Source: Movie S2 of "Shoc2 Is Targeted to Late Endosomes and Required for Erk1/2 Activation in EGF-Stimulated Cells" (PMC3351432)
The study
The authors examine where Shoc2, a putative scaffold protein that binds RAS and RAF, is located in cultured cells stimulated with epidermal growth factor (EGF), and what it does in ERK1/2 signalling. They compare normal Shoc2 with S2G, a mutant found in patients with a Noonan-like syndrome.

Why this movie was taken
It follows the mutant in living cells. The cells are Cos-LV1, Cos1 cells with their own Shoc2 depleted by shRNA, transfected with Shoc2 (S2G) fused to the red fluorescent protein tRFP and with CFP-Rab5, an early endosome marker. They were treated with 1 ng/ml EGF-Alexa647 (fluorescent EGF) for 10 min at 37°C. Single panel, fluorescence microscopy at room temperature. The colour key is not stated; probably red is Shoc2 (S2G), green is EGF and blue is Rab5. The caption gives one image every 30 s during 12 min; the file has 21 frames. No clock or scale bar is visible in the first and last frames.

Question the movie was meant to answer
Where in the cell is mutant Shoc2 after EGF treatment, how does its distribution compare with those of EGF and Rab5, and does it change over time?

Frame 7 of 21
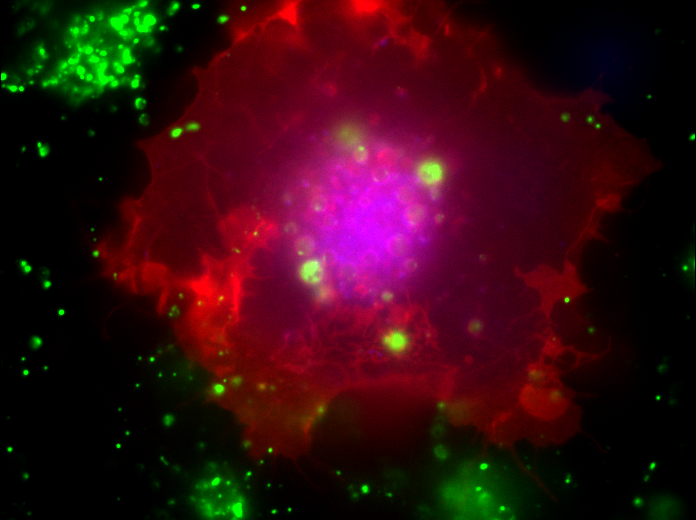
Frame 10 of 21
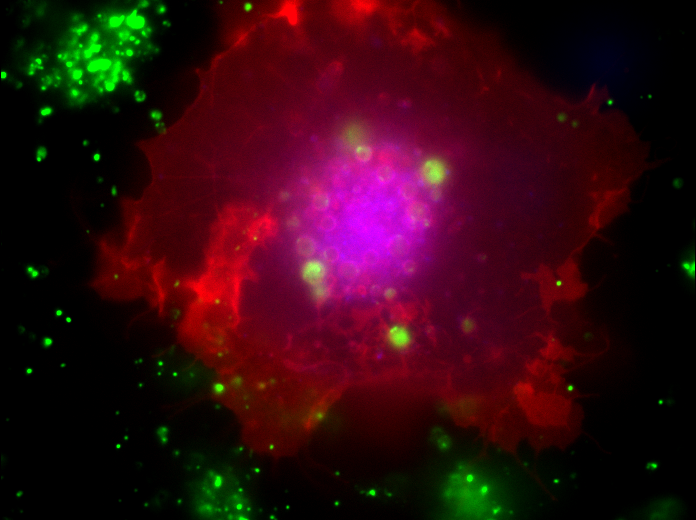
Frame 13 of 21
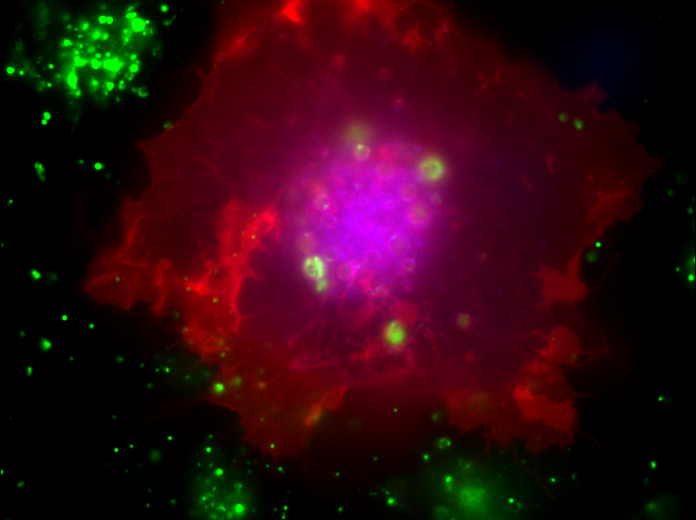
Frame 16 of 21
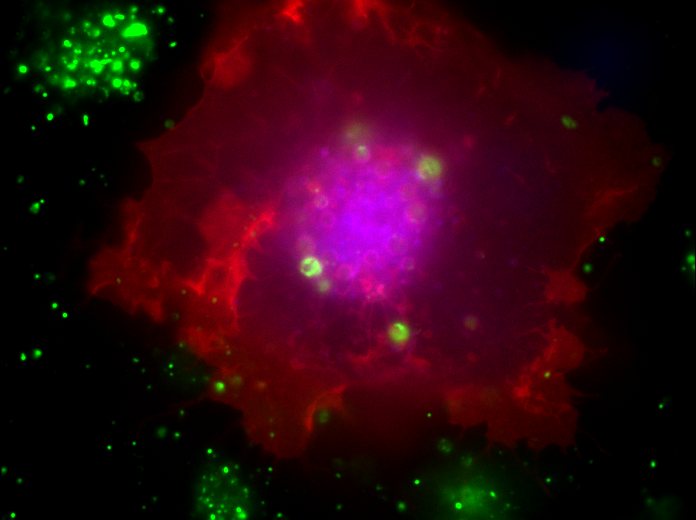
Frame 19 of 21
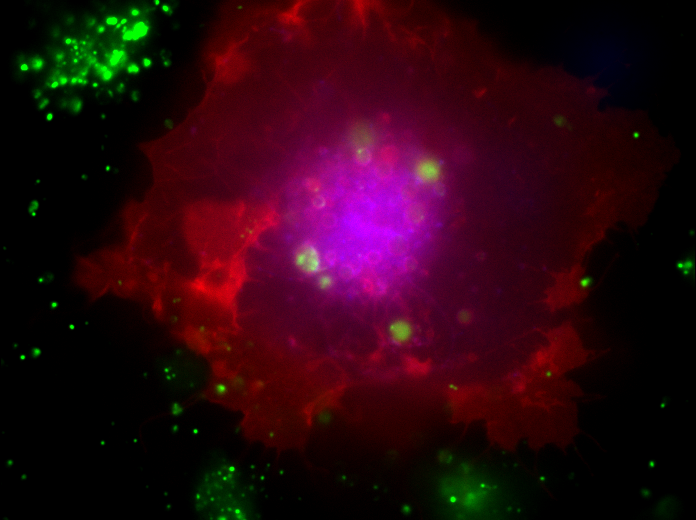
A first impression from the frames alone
Rab5 patches, rings and branching tubules build up where a Shoc2-bearing ruffle collapsed. Seen: the smooth Shoc2 (S2G) sheet breaks into strands and loops by frames 5-7. Rab5 then appears there as patches, later as small rings and long branched tubules that partly follow the same strands. Known: collapsing ruffles can yield macropinosomes, and Rab5 has been implicated in their formation. Inference: ruffle collapse may deliver myristoylated Shoc2 to early endosomes, a route separate from the small EGF vesicles, most of which lack Shoc2. The lasting Rab5 tubules are also unusual, since early endosome tubules are usually short-lived. No vesicle can be followed pinching off, and loss of the bright sheet could have unmasked existing Rab5 structures.

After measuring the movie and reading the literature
Endosome marker Rab5 gathers where a ruffle collapses
In one cell, a broad membrane sheet carrying mutant Shoc2 breaks into a meshwork, and about three minutes later the early-endosome marker Rab5 builds up in that patch as strands, rings and branching tubules that partly overlie the Shoc2 mesh.

This rests on one collapse in one cell; the other movie has no Rab5 channel. Internalisation, fluid uptake and the role of the mutation cannot be tested.

The cell starts with a smooth Shoc2 (S2G) sheet beneath its centre. Holes are already opening at the left end in frame 1, and by frames 5-7 it is a mesh. Rab5 alone shows only scattered dots and small rings there in frames 1-5; then come patches (6-9), a band (9-12), small rings (13-17) and a branched tubular net (17-21).

The change is real. Fine Rab5 structure rises from 3-5% to 7-10% of the area while mean Rab5 brightness stays flat. Connected tubule length goes from 0-14 to over 200 px, starting at frame 7; elsewhere it rises later. It is not wholly local: 7 of the 11 tiles with the largest gains are in the zone, 4 are not, and tubule stars form late at two other edges. Drift, scaling and bleed-through are too small to explain it, and a brighter ruffle at the left gains no Rab5.

Collapse precedes Rab5 in 9 of 9 columns, against 5 of 14 control columns, by a median of about 3 min, though column ranks do not match. One strand carries Shoc2 from about frame 3 and gains Rab5 only from frame 7, a rise beyond 300 random boxes. But only 4 of 15 early strands do so (controls 1 of 48), the contrast fades at frame 6 (3 of 14 against 6 of 45), and cross-correlation shows no direction in time.

I favour Rab5 joining part of the membrane left by a collapsed ruffle, a macropinocytosis-like event (about 55%). The main rival is existing endosomes moving in along the folds (about 25%); light or temperature may add late tubules. Delivery of Shoc2 to endosomes is inferred, and the little Shoc2 on the later rings counts against a simple version. EGF is absent from these structures.

The paper reports S2G on Rab5 donuts and cites this movie for endosome accumulation, but no passage found describes the collapse or tubules. Rab5 on membrane in Ras-active COS-7 cells is known, as are Rab5 endosomes from membrane tubules in flies; tubules from collapsed premacropinosomes are known but lack Rab5. What remains new is a single example. Fast confocal imaging with dextran would decide it.

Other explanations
1. Existing Rab5 endosomes and tubules move into the freed space and lie along the folds, about 25%. For: Rab5 vesicles already there in frames 1-5; symmetric lag; most early strands gain no Rab5, and the frame-6 strand test is weak. Against: one strand gains Rab5 along its length in place, beyond 300 random boxes.
2. General tubulation from light, room temperature or CFP-Rab5 overexpression, about 15% as main cause and a likely contributor to the late tubules. For: tubule length elsewhere also rises late, and stars form at two other edges; the largest single tile gain is outside the zone; EGF and Shoc2 signals fade. Against: onset at frames 6-9 at the site, later elsewhere. No low-light control exists.
3. Unmasking or focus, about 5%. Against: bleed-through is small (sheet inside/outside red 132-142/83, blue 20-22/19); small Rab5 rings are in focus in the zone while the sheet is intact; the brighter left ruffle gains no fine Rab5 texture. Widefield, so local height change is not fully excluded.
4. Drift, repeated frames or display scaling: red drift under 1 px, no duplicates, steady blue mean.

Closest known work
Nearest: PMC4179697 (review, passages opened), which reports Rab5 recruitment to the plasma membrane overlapping PIP3 in H-Ras-G12V COS-7 cells (Porat-Shliom 2008) and Rab5 at circular ruffles (Lanzetti 2004), plus SNX5 tubules on macropinosomes. Same: Rab5 on ruffle membrane in COS cells with Ras signalling. Differs: no Shoc2, no mesh-to-tubule sequence reported in the passages read. The primary papers were not opened.
PMC3753550 (passages opened): Drosophila surface flattening, where tubular plasma-membrane invaginations are platforms for new Rab5 endosomes. Same: flattening, tubules, Rab5. Differs: embryo; dynamin dependence shown; no EGF or Shoc2.
PMC8203412 (passages opened): premacropinosomes that do not close become Rab10 tubules that lack Rab5. Same: collapse into tubules. Differs: Rab5 absent.
PMC514490 (passages opened): the Rab5 effector Rabankyrin-5 acquired by a ruffle-derived vesicle. Differs: vesicle, not mesh.
PMC2726762 (passages opened): Rab5 and Rab21 on macropinosomes in macrophages.
PMC8325962 (title and abstract only): recycling tubules on macropinosomes.
Left as new: one example of Rab5 on EGF-poor strands and tubules at a collapsed Shoc2 (S2G) sheet.

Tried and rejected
Bleed-through, drift, repeated frames, brightening. Directional lag by cross-correlation: none. Wave order of columns: not significant. General gain of Rab5 on early strands: only 4 of 15, 3 of 14 and 5 of 17 at frames 4, 6 and 8; controls 1 of 48, 6 of 45 and 2 of 42. EGF as cargo: no overlap. Pinching-off: not resolvable at 30 s. Not run because impossible here: fluid uptake, actin, dynamin or PI3K block, wild-type Shoc2 with Rab5, low-light control. Correction to my first version: 7, not 8, of the 11 largest tile gains lie in the collapse zone.

